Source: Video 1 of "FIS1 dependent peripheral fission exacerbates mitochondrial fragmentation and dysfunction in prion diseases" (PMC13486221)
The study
The authors culture mouse neuroblastoma (N2a) cells with or without the neurotoxic prion peptide PrP106-126 (100 µM), in some experiments also altering proteins that act on mitochondria, and film mitochondria in the living cells.

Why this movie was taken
The file has no caption. It is most likely an example from the live imaging of mitochondria in N2a cells, either untreated or peptide-treated; which condition, and whether any protein was altered, is not known. The single green channel is most likely MitoTracker Green, a dye that stains mitochondria. Imaging was on a Zeiss LSM 880 Airyscan confocal microscope. The methods give 5 min of filming per recording, but the frame interval and the duration of this 44-frame clip are not stated. One panel, a small cropped field of 316 by 306 pixels; no clock, scale bar or labels are visible in the first and last frames.

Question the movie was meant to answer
How do the labelled mitochondria behave over time, in shape, position and continuity, and if anything changes, where along their length does it happen?

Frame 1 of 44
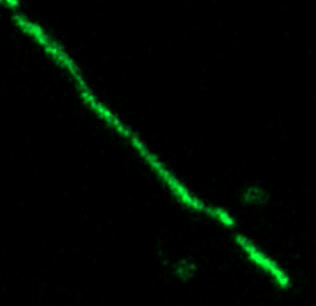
The mitochondria here lie end to end in a narrow file, most likely inside a thin neurite of an N2a cell, where there is little room for a branched network. MitoTracker Green, the probable label, accumulates in the matrix, so it reports where mitochondrial contents lie rather than how well they respire. In cells generally, Drp1 constricts and divides mitochondria, often where ER and actin have already narrowed them. Mitofusins and OPA1 rejoin the outer and inner membranes, while kinesin and dynein move the organelles along microtubules. The experiment asks whether prion peptide upsets this balance, although this cell's treatment is unknown.

At the start, the file holds long, slender mitochondria. A short piece is joined to the longer stretch behind it by a thin, dim neck, and a clear dark gap separates it from a rod-shaped mitochondrion at the end of the file. The neck could be a constricted tubule or two abutting tips; the gap probably separates two organelles, though a thin bridge could go undetected. A fainter notch midway along the long stretch is equally ambiguous. One frame cannot tell past fission from approaching fusion, so these junctions are the places to watch. Two dim, rounded bodies beside the file may be out-of-focus mitochondria or dye-containing vesicles.

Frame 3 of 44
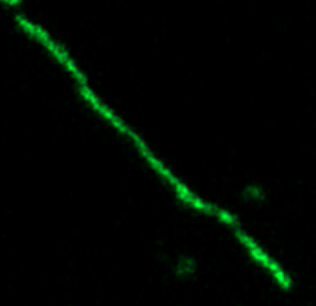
The facing tips of the short piece and the end rod have moved toward each other, so the dark gap of the first frame is now only a narrow, dim break. The rod's far end has not followed, so the rod seems to be extending its near tip rather than travelling whole. A motor pulling on the tip, or membrane tension relaxing, could do this. This is close apposition, perhaps tethering by mitofusins, but not yet demonstrable fusion: with one matrix dye, touching tips and a merged matrix look alike. Slight defocus could also blur the gap closed.

The neck behind the short piece and the notch midway along the file now carry more continuous signal, which weakens the reading of either as an advancing fission site. Both remain thin, so they may be narrow tubules whose dye was too sparse to register at first. By contrast, the gap at the opposite end of the file stays open.

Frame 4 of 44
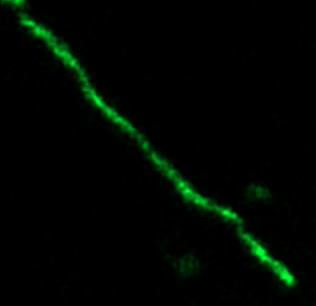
The short piece and the end rod stay in close contact, and a thin, dim strand of matrix signal now runs between their tapered tips with a slight sideways kink. Both tips narrow toward the contact, and the short piece looks a little more drawn out. Tethered tips or a newly opened, narrow matrix bridge would both look like this. The kink suggests that the tips meet slightly offset, perhaps because they lie on neighbouring microtubules. The strand is still much dimmer than either body, so fusion remains unproven; a bridge that persists and thickens, or the two pieces moving as one, would support it.

The thin stretch midway along the file has turned patchy again, so the earlier gain in continuity there was probably flicker in a narrow tubule with little dye, and says little about fission. The file and the rounded bodies shift together, which points to drift rather than motor-driven transport.

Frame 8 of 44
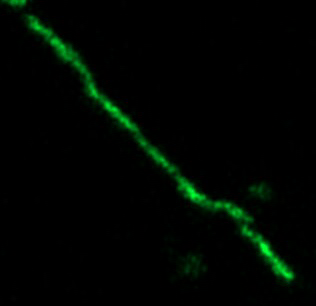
The short piece and the end rod are most likely still two separate organelles whose tips slide past each other rather than fuse. Their tips first draw together until they lie flank to flank with almost no gap, then a dark cleft reopens with the short piece's tip reaching beyond the rod's near tip. By this frame they are close again, but still offset. A shared matrix tube should not part so easily, so the thin strand noted earlier was probably overlapping or touching tips, not an established bridge. Transient fusion followed by separation is possible, but one dye cannot show whether contents mixed. Tips held on neighbouring microtubules could produce this side-by-side contact, with or without mitofusin tethering.

The neck behind the short piece bends but stays bridged by signal throughout, favouring one flexible tubule over two abutting mitochondria. The thin midway stretch also persists without a lasting break, so thinness alone has not led to division here.

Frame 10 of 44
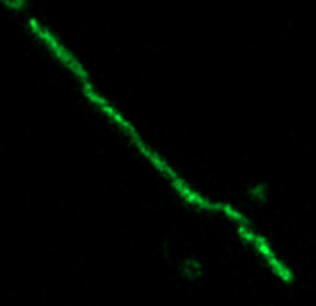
The long mitochondrion flexes without dividing. Its bend in the half away from the end rod sharpens into a small step, while matrix signal still runs through it. A tubule held at several points, probably by microtubule motors or tethers, would buckle this way when neighbouring segments are pulled or pushed slightly out of line. Two overlapping tubules could also produce the step. On the far side of the step the organelle's free end is drawing back from the neighbouring mitochondrion, whose own edge stays put, so the gap there is now distinctly wider than shared drift would give. That segment is probably being pulled, or shortening, toward the step.

The midway stretch looks beaded for one frame, then smooth again. Such quick reversal fits a thin tubule with sparse dye, or brief narrowing, better than committed Drp1 scission.

The neck behind the short piece is slimmer but still bridged. The short piece and end rod stay offset: their tips overlap more closely for a moment, then a narrow cleft shows again, so they keep touching without evident merger. That supports contact between separate organelles, though a brief exchange of matrix would be invisible with one dye.

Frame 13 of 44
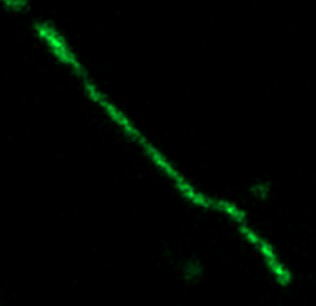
The far segment of the long mitochondrion is gathering matrix into its free end while the tubule behind it thins. That end suddenly broadens and brightens one frame after the last note, and by now its share of all the signal has risen by about half, whereas the shaft's share has fallen; even bleaching cannot produce such a shift. The free end also keeps withdrawing from the neighbouring mitochondrion, so the segment is compacting from its tip inward. Over the same three frames the step straightens into a thin neck with about a quarter of the brightness of the tubule nearer the short piece, making it the strongest candidate division site so far. Drp1 or actin-driven constriction could do this, as could tension or local swelling that draws contents into a bulge; if the step was really two overlapping tubules, they may simply be sliding apart. Faint signal cannot show whether the membranes have separated, so a lasting gap or independent movement is needed.

The short piece and end rod no longer overlap: their tips now face each other across a narrow, dim gap, further evidence against stable fusion. The neck behind the short piece remains bridged and is hardly slimmer, so no division is evident there.

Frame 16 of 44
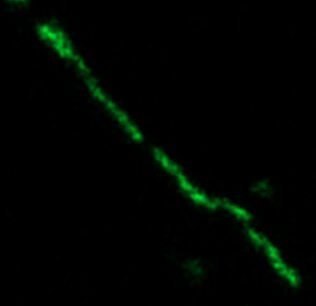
The long mitochondrion has most likely divided at its thin midway stretch. Signal there is still continuous one frame after the last note, then dims to a near break, and now a clear dark gap separates two well-defined tips. In other cells, Drp1 completes such scission, often at ER- or actin-marked constrictions, but none of these is labelled here. Tension may have helped: the short piece and end rod have shifted away from the break slightly more than the nearby rounded bodies, so the far side is probably being pulled or recoiling. One frame of clear separation cannot exclude a very thin, dye-poor or defocused bridge.

This corrects my choice of the step as the strongest division site: its neck is as thin as before yet stays bridged, while the midway stretch, brighter than the step in the last note, is the one that gave way. The broad segment beyond the step has become shorter and stouter, suggesting continued gathering of matrix, and its free end has withdrawn further from the neighbour.

The neck behind the short piece holds, while the short piece and rod briefly touch, then part again.

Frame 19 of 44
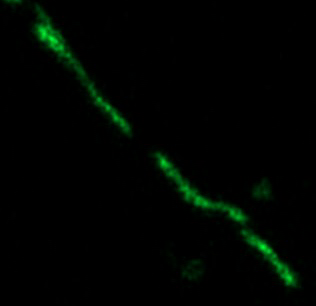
The long mitochondrion's midway break now behaves as a completed division: the gap grows to more than twice its width over three frames and stays free of signal. Most of the widening comes from the daughter farther from the end rod, whose new tip draws back steadily, while the other daughter's tip shifts only slightly and the nearby rounded bodies barely move. This refines my earlier suggestion that the far side was recoiling: the larger movement is now on the opposite side of the break. Motor pulling or slow elastic shortening could drive it.

At its other end, that daughter most likely sends out a thin, dim tubule. It begins as a nub on the shoulder of the broad tip and lengthens toward the neighbouring mitochondrion, whose edge stays put, roughly halving the open gap in two frames; the broad tip itself does not advance. In other cells kinesin-1 (KIF5B) draws such thin tubules out along microtubules (PMC7478960), but motors are not labelled here, and a separate thin mitochondrion could be emerging from alongside. The tubule has not yet clearly joined the neighbour, so fusion is not shown.

The step's neck recovers a little and stays bridged, though the shaft around it is now thin as well. The neck behind the short piece also holds, while the short piece and rod remain separated by a narrow cleft.

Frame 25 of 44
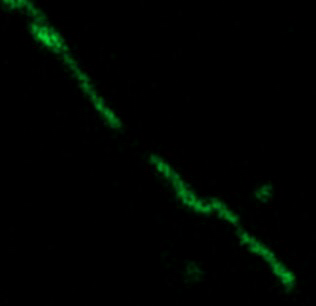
The division is holding: the break stays free of signal through all six frames and widens further, though more slowly than before. The daughter farther from the end rod again does most of the moving. Its new tip draws back while its broad end barely advances, so it is shortening more than travelling whole, perhaps by elastic recoil or motor pull on the new tip.

The thin tubule from that broad end has reached the neighbouring mitochondrion. Its leading end closes the remaining gap two frames after the last note, while the neighbour and the broad tip stay where they were, and the strand then remains continuous for the rest of the interval. In other cells such tubules fuse with mitochondria they meet, so the daughter may be joining a new partner soon after leaving its old one. The steady bridge contrasts with the flickering contact at the end rod and makes fusion plausible. Matrix mixing cannot be seen with one dye, so close tethering, or a separate thin mitochondrion lying over the broad end, remains possible.

The short piece and rod touch, part and touch again through a dim strand, still without stable merger. The neck behind the short piece thins to about half the brightness of the adjoining tubule, then recovers and arches sharply, as if that tubule were buckling under compression. Overall dimming is probably bleaching.

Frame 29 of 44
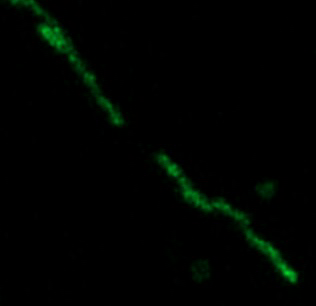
The buckled tubule behind the short piece is relaxing without dividing. Its arch stays sharp for two frames, then flattens over the next two, while matrix signal still spans the neck. The short piece straightens and its far tip reaches slightly further along the end rod, so compression is probably being released as that tip slides forward; a weakening motor pull or tether could do the same. Recovery from such a sharp bend supports one flexible tubule rather than two abutting mitochondria.

The short piece and rod now stay in near-continuous contact, their tips joined by a dim, offset strand that brightens briefly and thins again. Contact is lasting longer than before, but the strand has not thickened, so fusion remains unproven. At the retracted daughter's broad end, the thin tubule to the neighbouring mitochondrion also holds without a break.

The completed division persists with an empty gap that hardly widens beyond shared drift, suggesting that most of the recoil is spent. The retracted daughter's thin part turns beaded, most clearly for one frame, but signal still runs between the beads, so no second division is shown.

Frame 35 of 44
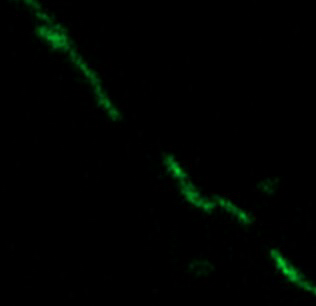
The end rod has broken contact and is moving away, the clearest sign yet that it and the short piece were separate mitochondria, or had at most a brief, unseen connection. The dim strand between their tips gives way to a narrow cleft, and a clear gap then grows over the last three frames. The rod's near and far tips both move outward while the rounded bodies barely shift, so the rod is travelling whole, probably pulled by kinesin or dynein along a microtubule. Its leading part thins and bends, as a tubule under pull might. The short piece's tip stays behind without being drawn out, so any tether was weak or had already released.

I wrote that recoil at the completed division was mostly spent, but its gap is widening again, now mainly because the daughter nearer the rod draws back its tip. The neck behind the short piece is dimmer in the last frame but still bridged, and similar dimming has reversed before.

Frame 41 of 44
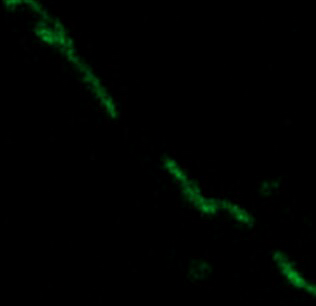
The file has settled into a pause: the two daughters and the end rod stay apart. The rod's near tip has almost stopped and its leading part straightens and bends again, so the pull on it was brief, probably a short motor run ended by detachment or anchoring. The gap at the completed division stays empty and barely widens, with no return towards refusion.

The neck behind the short piece dims a little more, then recovers to a smooth, continuous curve within two frames, and remains bridged despite thinning again. Repeated recovery favours a flexible, dye-poor tubule over advancing scission.

At the retracted daughter's broad end, the thin tubule toward the neighbour lies along its flank, at times with a dark slit between them, and seems to meet the shaft just beyond. The broad end therefore looks like a side branch, as if the tubule's root has shifted from the shoulder toward the shaft, so that shaft, tubule and neighbour now form one line. A tubule that fused with the neighbour would give this picture; two overlapping mitochondria could too, and one matrix dye cannot separate them.

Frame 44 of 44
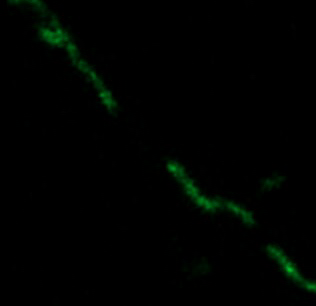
The end rod has reversed: its near tip creeps back toward the short piece, mostly in the last frame, and narrows their gap by roughly a third. Its bright part shifts the same way, so matrix content is moving too, although the far tip lies out of view and extension cannot be separated from whole-organelle travel. A switch between opposing motors, or elastic return after the pull, could cause this. The earlier separation was therefore not a lasting departure, but contact has not resumed.

The midway division remains empty and is about a sixth wider, as both daughters' tips draw back a little, with no sign of refusion. The neck behind the short piece stays bridged, and the retracted daughter's shaft looks thin and beaded without a clear break.

Overall, the movie supports one lasting division, at the thin midway stretch, while other narrowings stayed bridged and contacts with the end rod never became stable fusion. The far daughter's thin tubule, by contrast, reached its neighbour after the division and still meets it, so a new fusion there is possible. Drp1's role is inferred, and one clip of unknown treatment says nothing about the prion peptide's effect.

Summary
Mitochondria in this file, probably inside an N2a neurite, are flexible tubules whose shape likely reflects motor pulling, tethering, membrane tension and constriction. Times are frame numbers because the interval is unknown. In frames 1–10, the long mitochondrion flexes and its thin stretches fluctuate, while the short piece at its end touches and slides past the end rod without stable fusion. From about frame 8 to 16 its far, free end draws back from a neighbour and, from frame 11, gathers matrix into a stout bulb while the shaft thins; the step is faintest around frames 13–20 but never breaks. The thin midway stretch breaks by frame 16, and its signal-free gap widens to the end. At first the daughter farther from the rod draws back most, shortening against its broad end; later both daughters retract. From about frame 17 that broad end most likely extends a thin tubule, which meets the neighbour by frame 21 and stays in line with it. The short piece's neck buckles and recovers around frames 25–29. The rod pulls away at frames 33–35, pauses, then creeps partly back by frame 44. Drp1, motors and tethers are inferred, not labelled.

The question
Partly answered. The mitochondria bend, thin, retract and shift, but only one lasting loss of continuity within a mitochondrion is shown: the long mitochondrion most likely divides near its midpoint, close to the notch visible in frame 1. Frames 14 and 16 bracket the break, and frames 29 and 44 show its tips ever farther apart, which makes simple flicker unlikely. The step and the short piece's neck narrow but stay bridged. Contacts with the end rod come and go, and frame 44 shows them apart. A possible gain of continuity lies at the opposite end, where the daughter's tubule meets the neighbour; fusion there fits the lasting bridge but is unproven with one dye. Two abutting mitochondria separating at the notch cannot be fully excluded. Treatment effects cannot be judged.

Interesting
1. The break lies near the midpoint, at an already thin site. In other cells, midzone division favours biogenesis, whereas division near tips precedes mitophagy (PMC10998583). I am fairly confident of the position, but its meaning here is a guess. Imaging Drp1, MFF, FIS1, ER and membrane potential would test it.

2. Thinness alone does not predict division. The midway stretch is as faint in frame 1 as just before it breaks, yet recovers in between; the step becomes fainter still and survives, as does the neck through its buckling. Scission may need Drp1 or particular tension; pulling force can drive fission in other cells (PMC10998583). Moderately sure, since dim signal hides true width. An outer-membrane marker with Drp1, plus matrix photobleaching, could show whether each neck stays connected.

3. One end of the mitochondrion remodels around the division: it bulges before the break, anchors the shortening daughter after it, then sprouts a tubule that reaches a new neighbour. Stored tension or motor pull could link these steps, and the tubule suggests a partner exchange. The sequence is clear, apart from whether the tubule truly arises from this organelle; the cause is uncertain. A second clip from this study likewise shows a divided tubule shortening into a stout body. Laser-cutting tubules with and without nocodazole or dynein inhibition would separate recoil from transport, and a photoactivated matrix marker would test fusion with the neighbour.

